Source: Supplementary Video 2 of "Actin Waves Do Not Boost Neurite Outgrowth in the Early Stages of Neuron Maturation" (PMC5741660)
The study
The authors use long-term live imaging and super-resolution microscopy of cultured postnatal rat hippocampal neurons, 1-2 days in vitro, to study actin waves (actin-rich, growth cone-like structures on neurites), how they relate to the growth cones at neurite tips, and what regulates them.

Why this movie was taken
It belongs to the basic description of actin waves and tests a different substrate, poly-D-lysine, with no drug reported. Neurons express mCherry-LifeAct, which labels filamentous actin (shown in grey; brighter means more label). Single widefield fluorescence panel; a fixed arrow labelled "Actin Waves" points to a neurite near the cell body. The printed clock runs from 00:00:00 to 06:49:30 (h:min:s). The supplement states one image every 10 s, but the clock and frame count suggest roughly 1 min per movie frame, so the interval is unsure. Scale bar 20 µm.

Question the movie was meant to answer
On poly-D-lysine, do actin waves occur, how do they behave over hours, and what do the neurites and their tips do meanwhile?

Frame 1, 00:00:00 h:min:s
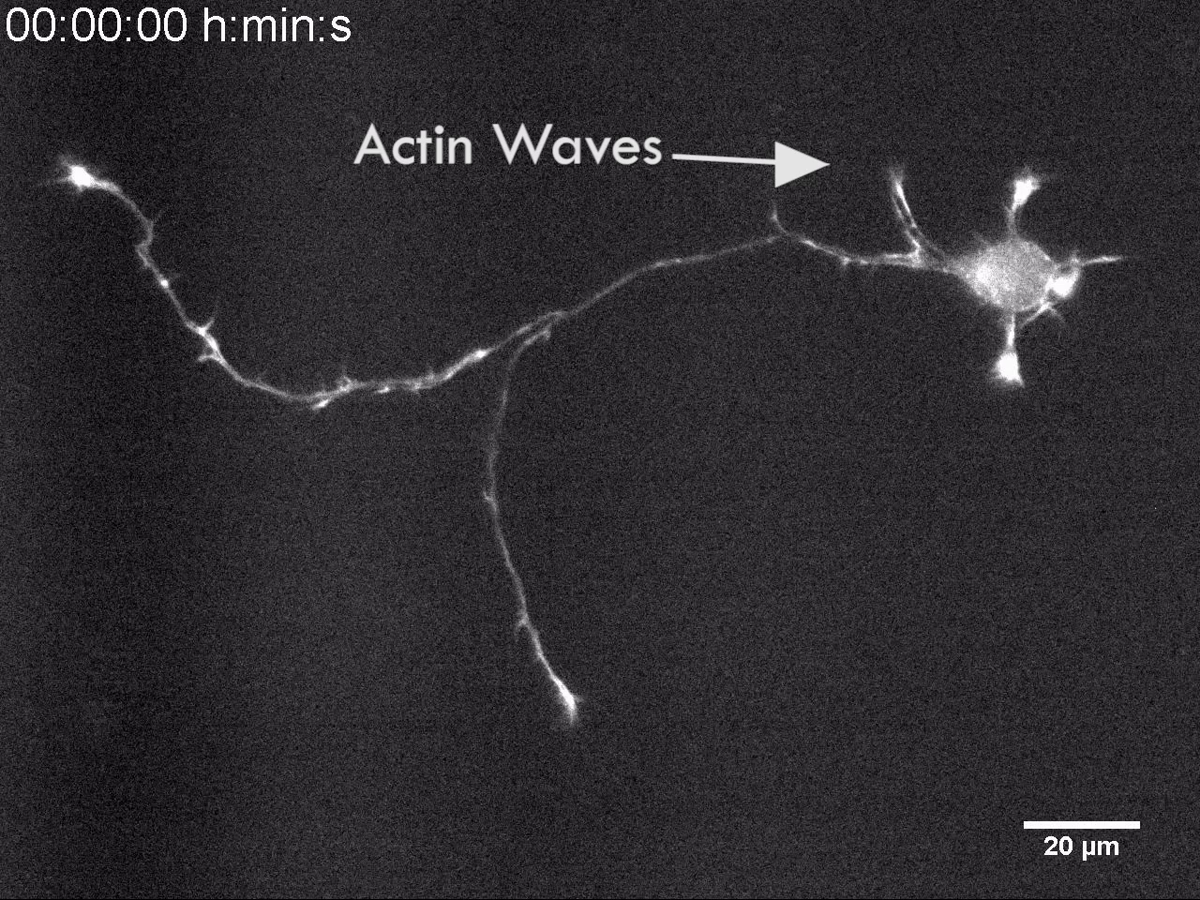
This is a young hippocampal neuron that has broken symmetry: one neurite has outgrown the rest and is probably the future axon, though no axon marker confirms it. That neurite runs about 170 µm to its farther tip and forks partway, while the other processes remain short around the soma. Each growth cone is a motor for outgrowth. Actin polymerises at its leading edge, myosin and membrane tension drive the network rearward, and adhesion to the substrate turns this flow into traction, while microtubules fill in the shaft behind. LifeAct marks where filaments are concentrated, so the tips of both long branches and of the short neurites shine, whereas much of the long shaft is dim.

Actin waves are growth cone-like patches that, in other work, arise near the soma and travel outward at a few micrometres per minute, sustained by directional actin turnover and adhesion. Here the substrate is poly-D-lysine, which holds cells largely by charge, so the movie tests whether waves form without a laminin coating.

Candidates already exist: an actin-rich, spiky swelling sits along the farther branch, and filaments are enriched where a side process leaves the proximal neurite. A single frame cannot tell travelling waves from stationary filopodia or budding branches.

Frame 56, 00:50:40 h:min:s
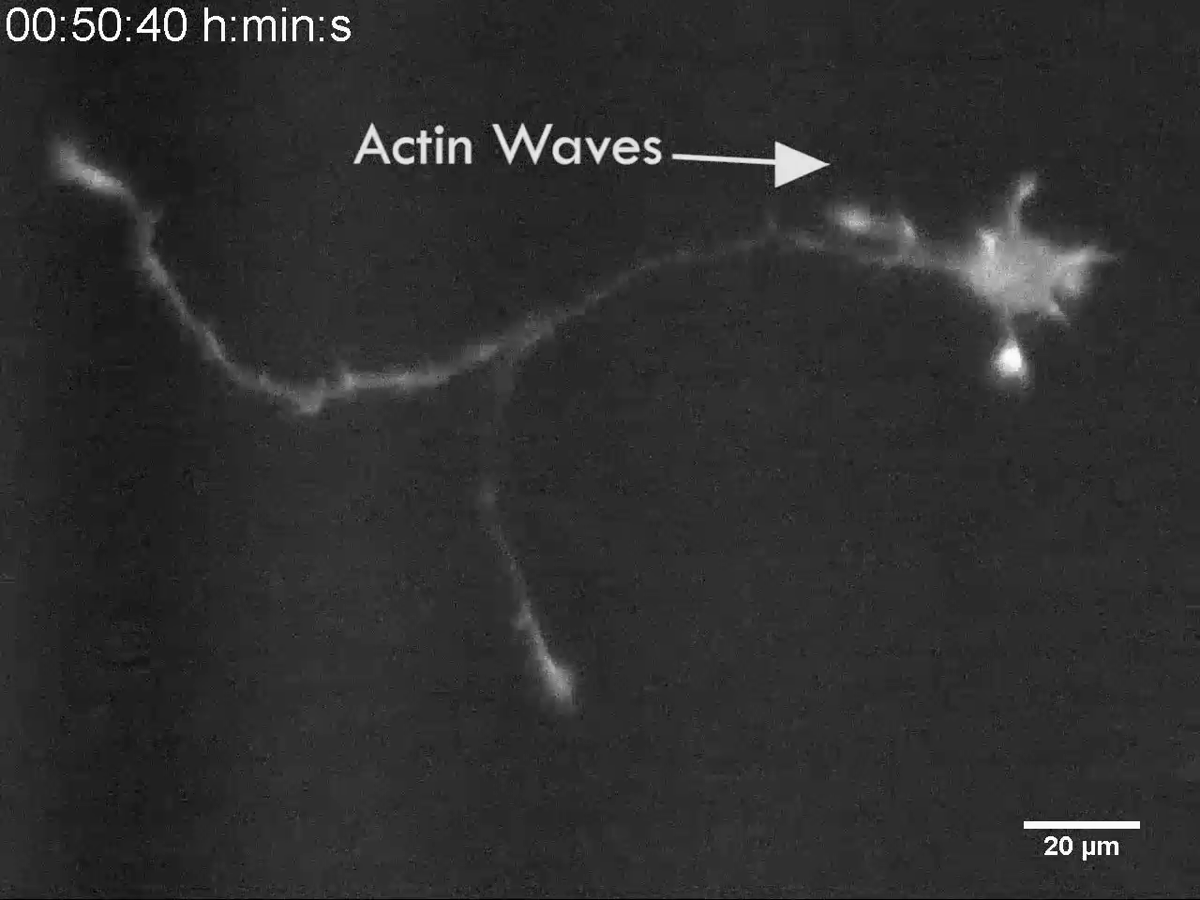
The side process near the soma has gone from slender probe to compact, growth cone-like actin structure, and that structure is now leaving its root, making it the first good wave candidate. The process first lengthened from about 14 to 22 µm within 11 min, probably by filament elongation in a bundle. It then shortened sharply by about 26 min and gathered a dense actin cap. Retraction may have recycled actin locally while new nucleation built a broader, adhesive network. From about 00:43 the cap moved outward beside the proximal neurite, about 6 µm by now and close to 1 µm/min, while a thin stub stayed at the old root. This separation fits a wave setting off, or a growth cone leading a new arm along the shaft; blur in the last frame prevents a decision.

The spiky swelling on the farther branch dispersed and a patch briefly reappeared nearby, which suggests a local actin hot spot. The farther tip fluctuated by only a few micrometres. The shorter branch's growth cone drew back about 8 µm by 00:36, toward its standing side spur, then recovered roughly 5 µm. A brief loss of adhesion or actomyosin contraction could do this.

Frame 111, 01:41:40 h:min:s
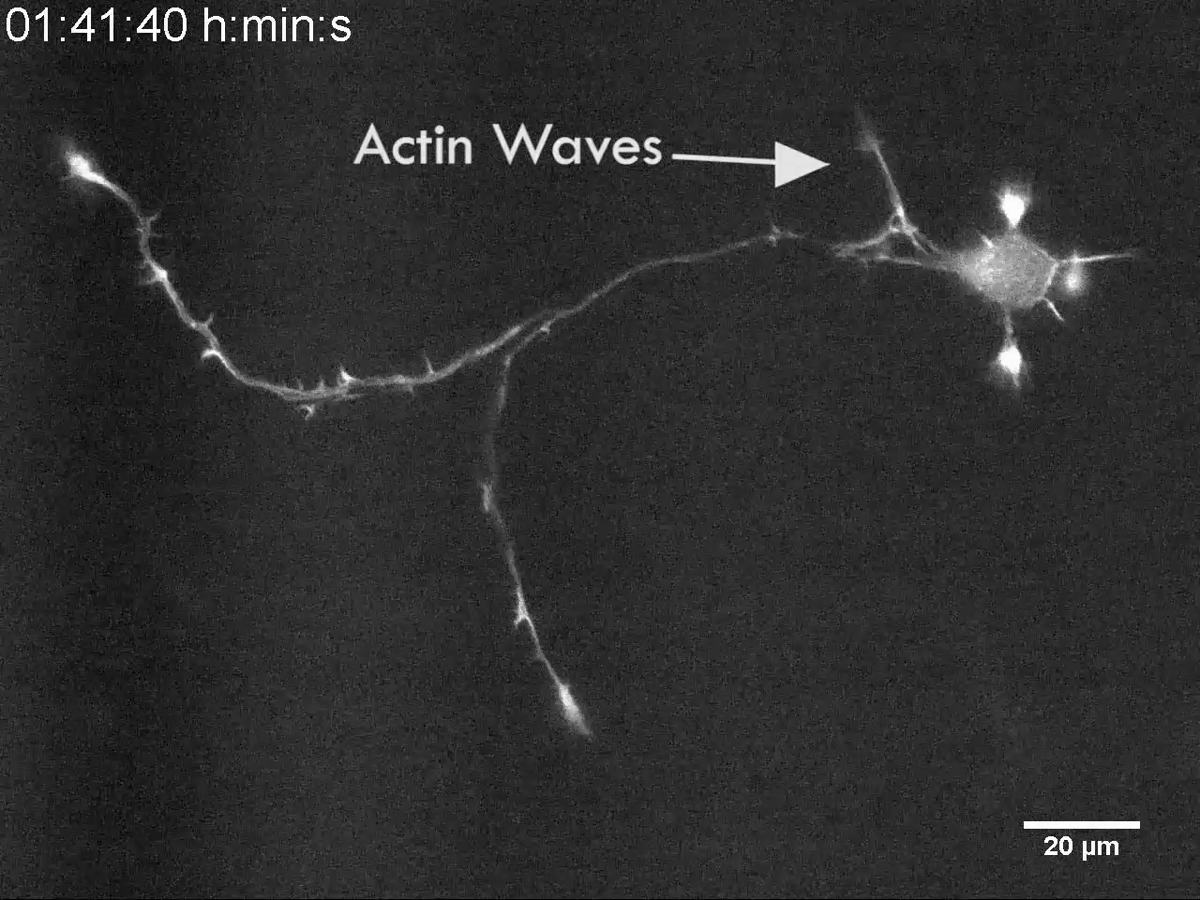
The neuron has sent two growth cone-like actin patches outward from the side process's root, the clearest wave behaviour so far. The first kept moving after 00:51 and reached a bend in the proximal neurite by about 01:04, some 19 µm from its start at roughly 1 µm/min. Once focus returned, a thin strand ran from the root to that point beside the shaft. The strand then pulled back within about 8 min and a dense actin cap re-formed at the root.

The second patch left this cap at 01:13, moved steadily outward with a bright thread behind it, merged with the shaft and reached the same bend by about 01:29, about 16 µm at 1 µm/min. It spread thin there, passed no farther, and the strand receded by 01:41. Directional actin turnover coupled to adhesion probably drove both runs. Each may equally be called the growth cone of a transient arm laid along the neurite, since a separate strand remained visible for much of the time. Neither reached a neurite tip.

The outward arm shortened, then grew to roughly 20 µm between 94 and 102 min. A short process on the soma rounded up its tip into a dense actin cap. The shorter long branch gained about 4 µm, while the farther tip stayed nearly still.

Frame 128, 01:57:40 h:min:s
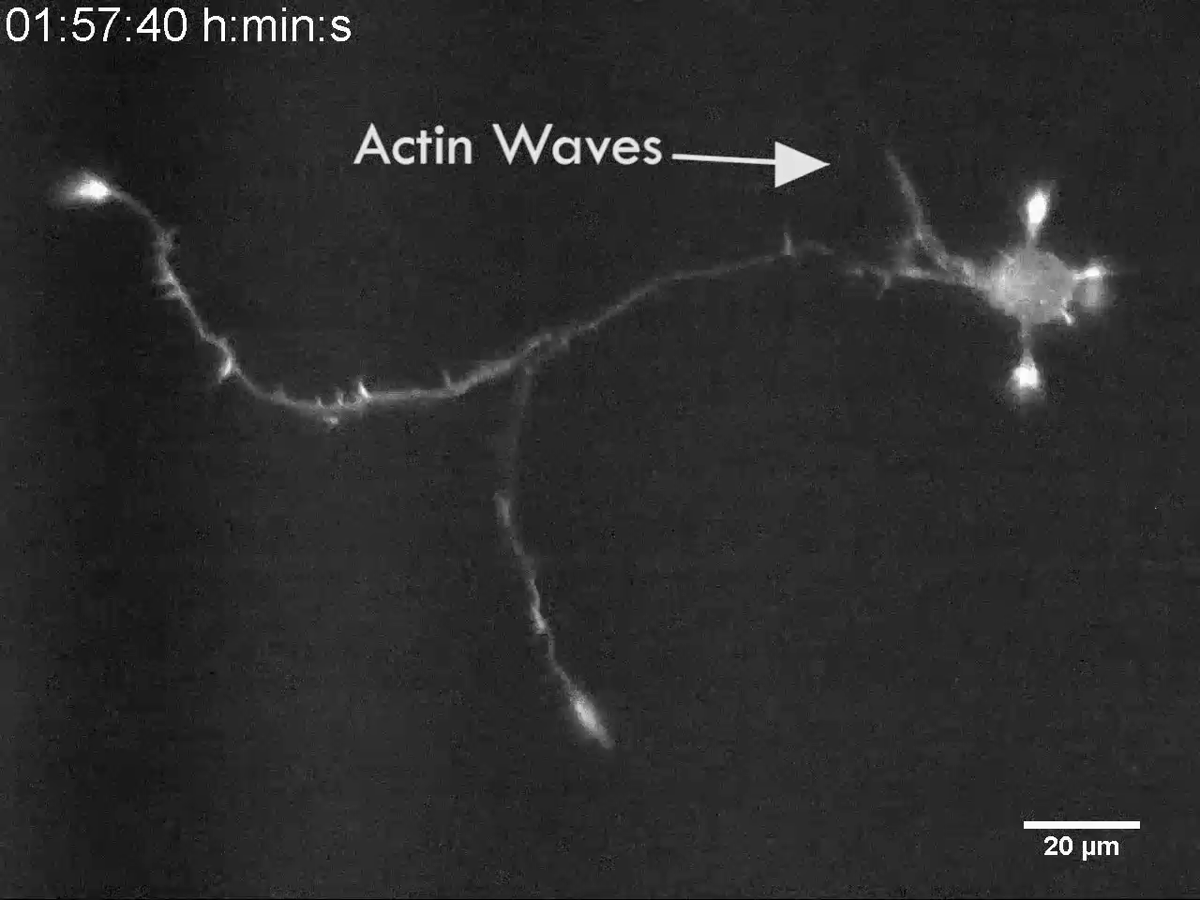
The outward arm of the side process behaves like a filament-driven probe rather than a wave. It grew from about 20 to 29 µm within 6 min, roughly 1.5 µm/min, and became a thin, almost capless thread. It then held its length for several minutes before shortening from about 01:51 to roughly 17 µm now, with some of that last loss perhaps hidden by blur. Polymerisation probably outpaced rearward flow at first, then weak attachment or slowed assembly let the bundle be pulled in. The arm along the neurite also shrank to short spurs, and no actin patch left the junction for the distal shaft.

Both long branches have stalled growth cones that are still mechanically active. The shorter branch's tip hooked sideways at 01:49, gathered into a compact cap, then straightened again with almost no net gain. On the farther branch, dense actin slid back about 8 µm from the tip between 01:43 and 01:51, against the usual outward direction of waves, and the tip then recapped by 01:54 without moving more than a few micrometres. Uneven adhesion, rearward actin flow or local actomyosin contraction could explain both.

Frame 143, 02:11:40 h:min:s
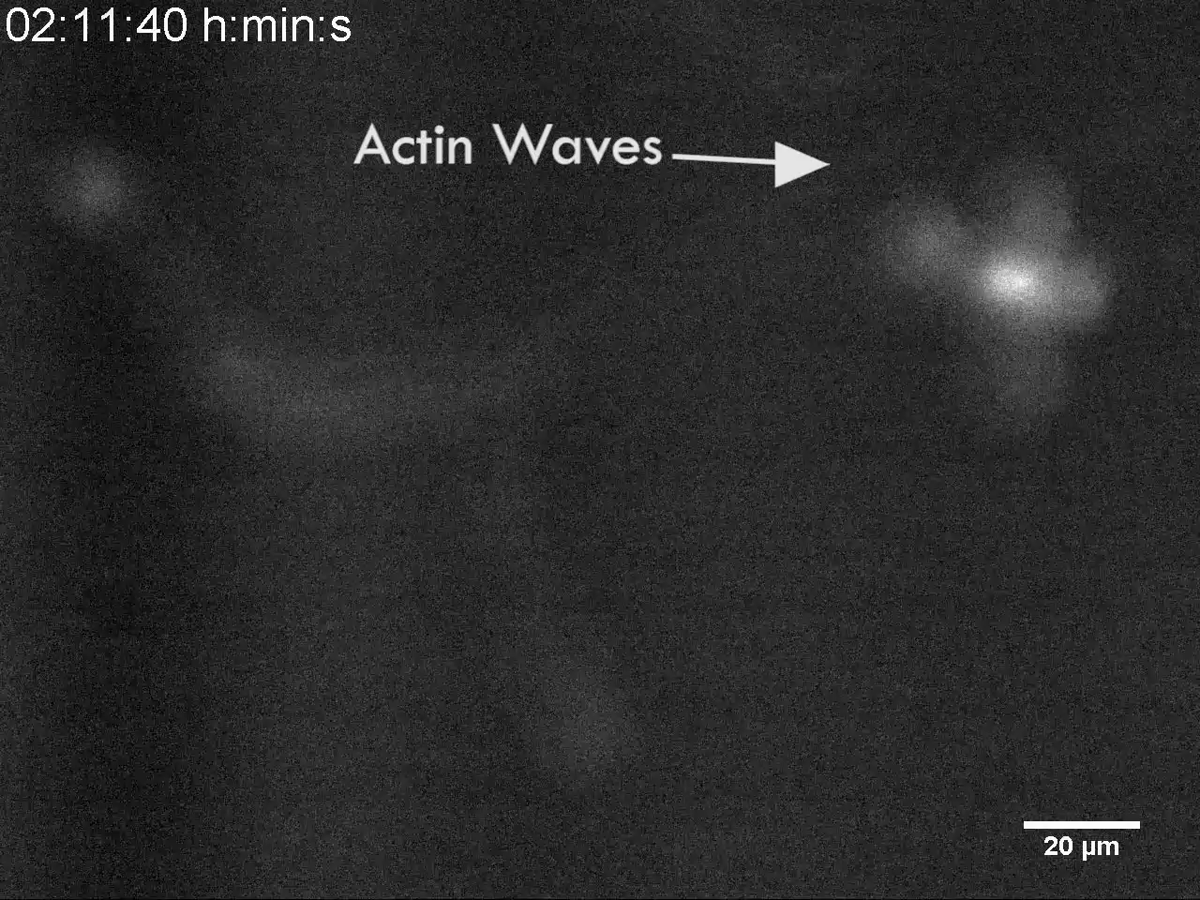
The side process near the soma has begun to load actin at its base, making it a fresh candidate for a wave. Its outward arm held at about 16 µm, so the earlier shortening was real, then withdrew a few micrometres by 02:04. Meanwhile, a dense thickening formed close to the soma and shifted about 4 µm outward along the process by 02:06, roughly 1 µm/min. New nucleation coupled to adhesion could drive this, but actin gathering from the retracting arm is also possible. The later focus loss erases thin filaments, so the apparent disappearance of the arm and shafts after 02:06 is not retraction or actin loss.

On the far side of the soma, a short process bent and gathered into a compact ball. That ball stayed relatively sharp along with the soma as other tips blurred, so it is perhaps lifted off the substrate and too poorly anchored to generate traction. Neither long tip showed clear net advance while it could be resolved.

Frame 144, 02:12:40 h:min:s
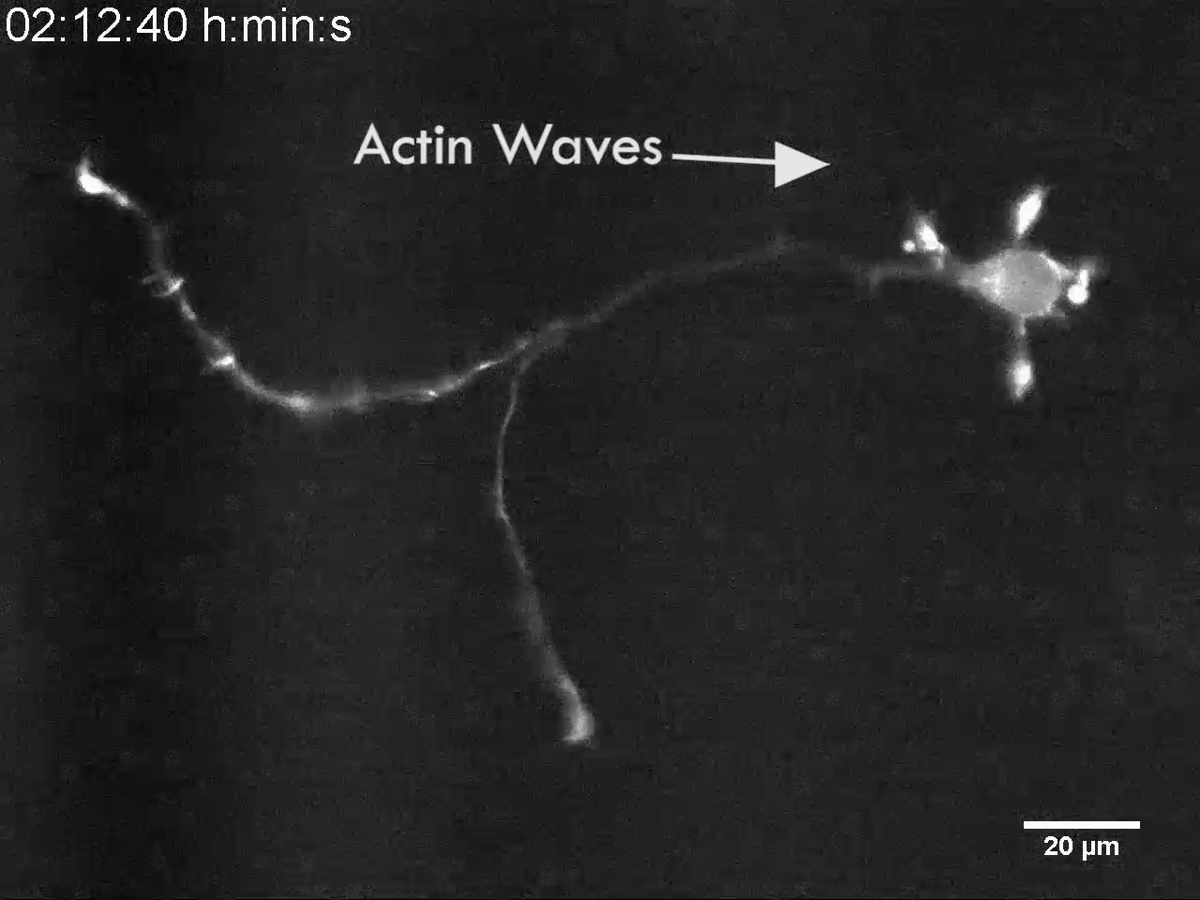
The side process near the soma has condensed into a short, actin-dense cap, still rooted on the proximal neurite. It now reaches only about 10 µm, down from roughly 16 µm before focus was lost. Its thin outward arm has probably been drawn in, while the base thickening either moved outward to become this cap or merged with the retracting actin. A small bead beside it may be the remnant of a second arm. This remains a growth cone-like structure that could seed a wave, but the shaft beyond it carries only a faint spur and no dense patch, so nothing has been launched.

Both long branches and their actin-rich tips are intact, confirming that their disappearance was optical. The small patches with side filopodia on the farther branch cannot be called new. The compact ball beside the soma persists, but it is now sharp together with the attached tips, which weakens my suggestion that it had lifted off.

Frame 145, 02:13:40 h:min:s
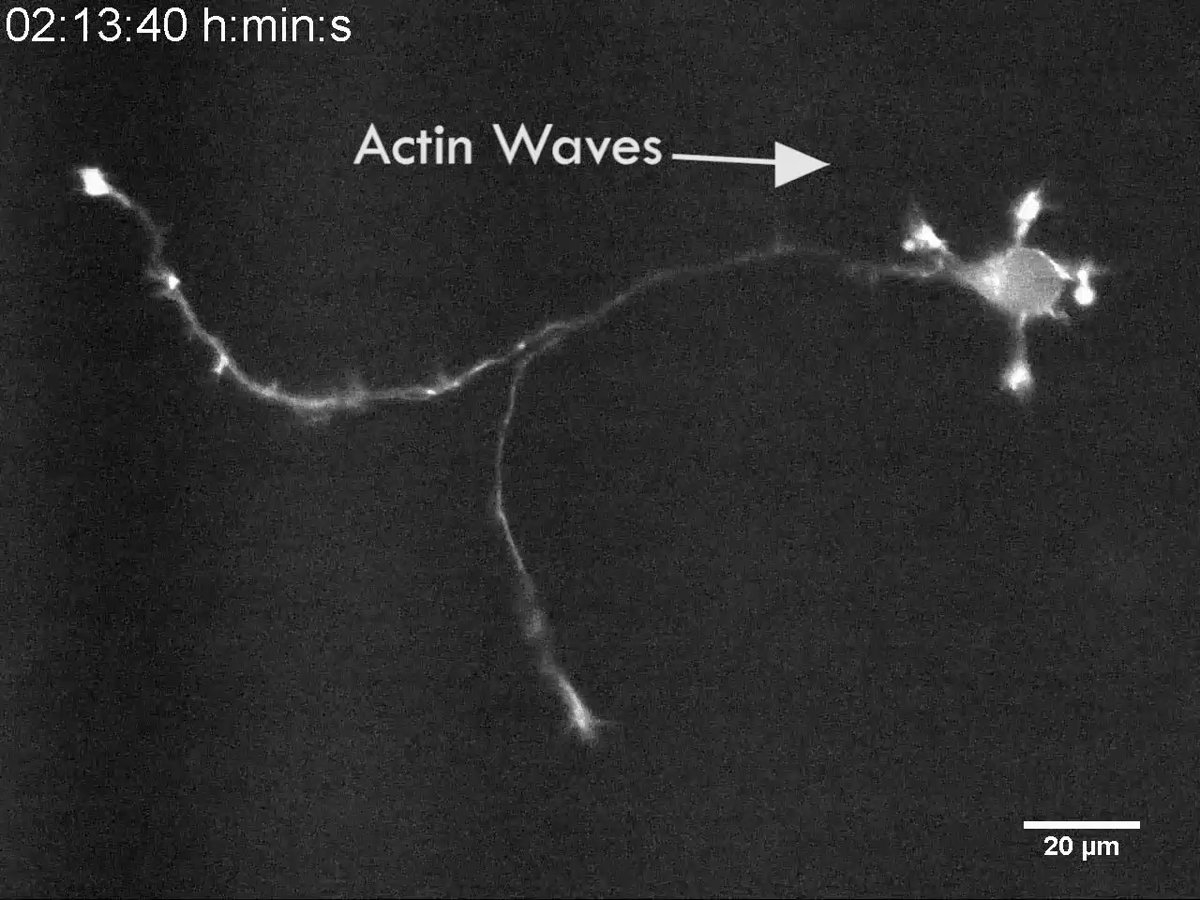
The side process near the soma still holds its actin in a compact cap rooted on the proximal neurite, and no wave has set off in this minute. With focus sharper, the cap resolves into a dense core with a faint fringe reaching a few micrometres outward, probably filopodia or a thin veil. The long outward arm is still missing, which strengthens the case that it was really withdrawn. The bead persists beside the core, and the neurite beyond carries only weak, diffuse label.

On the far side of the soma, the compact ball connects to a second actin-rich bead, and a strip of cortical actin runs along the soma toward them. This fits a bent, stalled process better than a detached fragment. Fine projections also show at the other short tips and at the shorter long branch's growth cone, but better focus could explain them. Neither long branch made a clear net advance.

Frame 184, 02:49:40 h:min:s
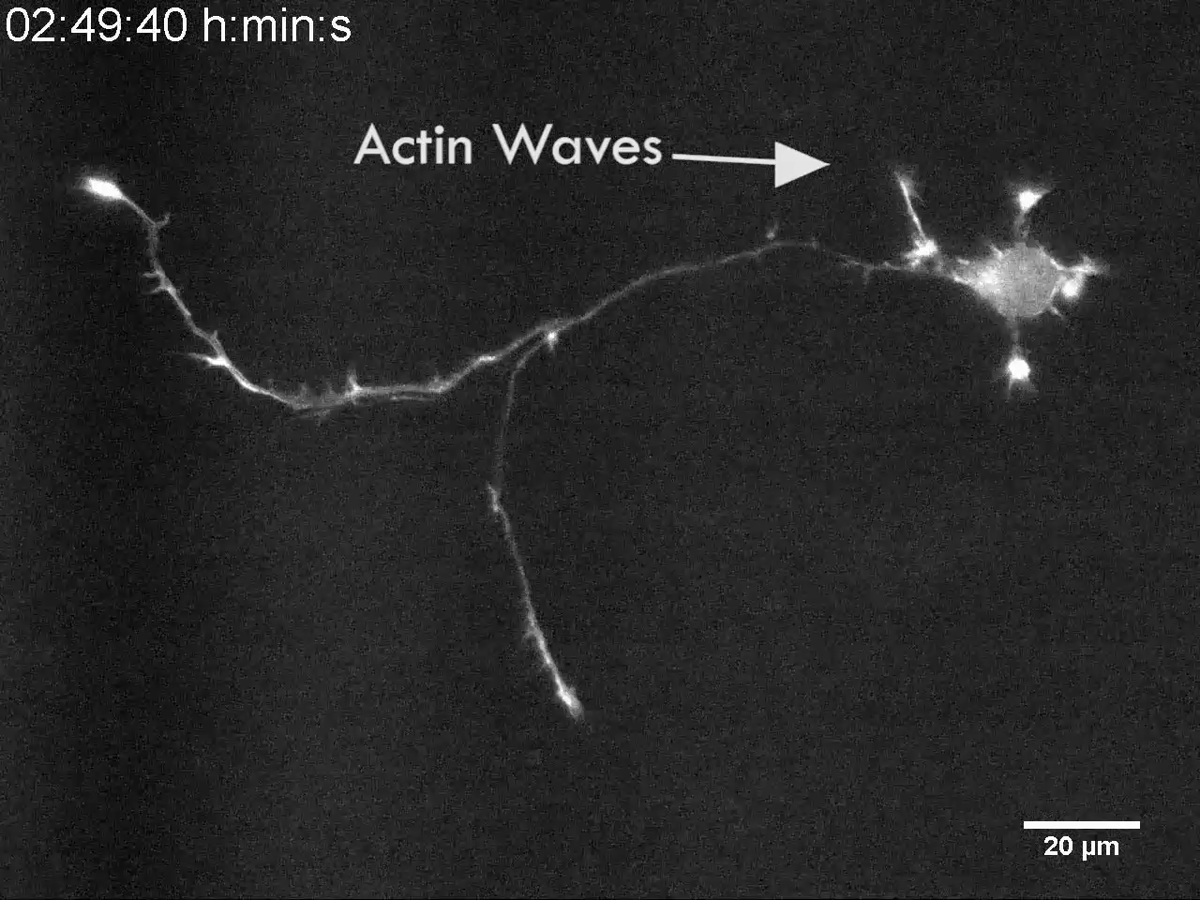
The farther branch carried an actin wave into its own growth cone, the first followed all the way to a tip. At 02:19 the tip had lost its cap and actin sat in two stretches of shaft behind it. From about 02:24 the outer patch, some 25 µm behind the tip, moved outward minute by minute as an elongated, spiky mass at roughly 1.6 µm/min. It left the shaft behind it dimmer apart from local filopodia, and met the tip by 02:40, where a fan became a dense cap. It arose at a spiky site on the distal shaft, so it was not followed from the soma. The tip had drawn back about 2 µm and so far regained only part of this. In other cultures on poly-lysine, tips retract slightly as a wave approaches and extend after it arrives [PMC5372798].

The cap near the soma sent out a thread to about 33 µm by 02:37. Meanwhile a smaller patch left the root along the proximal neurite, moved about 9 µm between 02:28 and 02:38 and faded. Dense actin also gathered at the root before the thread collapsed to roughly 10 µm within about 3 min; it then regrew to 14 µm with a small fan. The shorter branch retracted a few micrometres after 02:43.

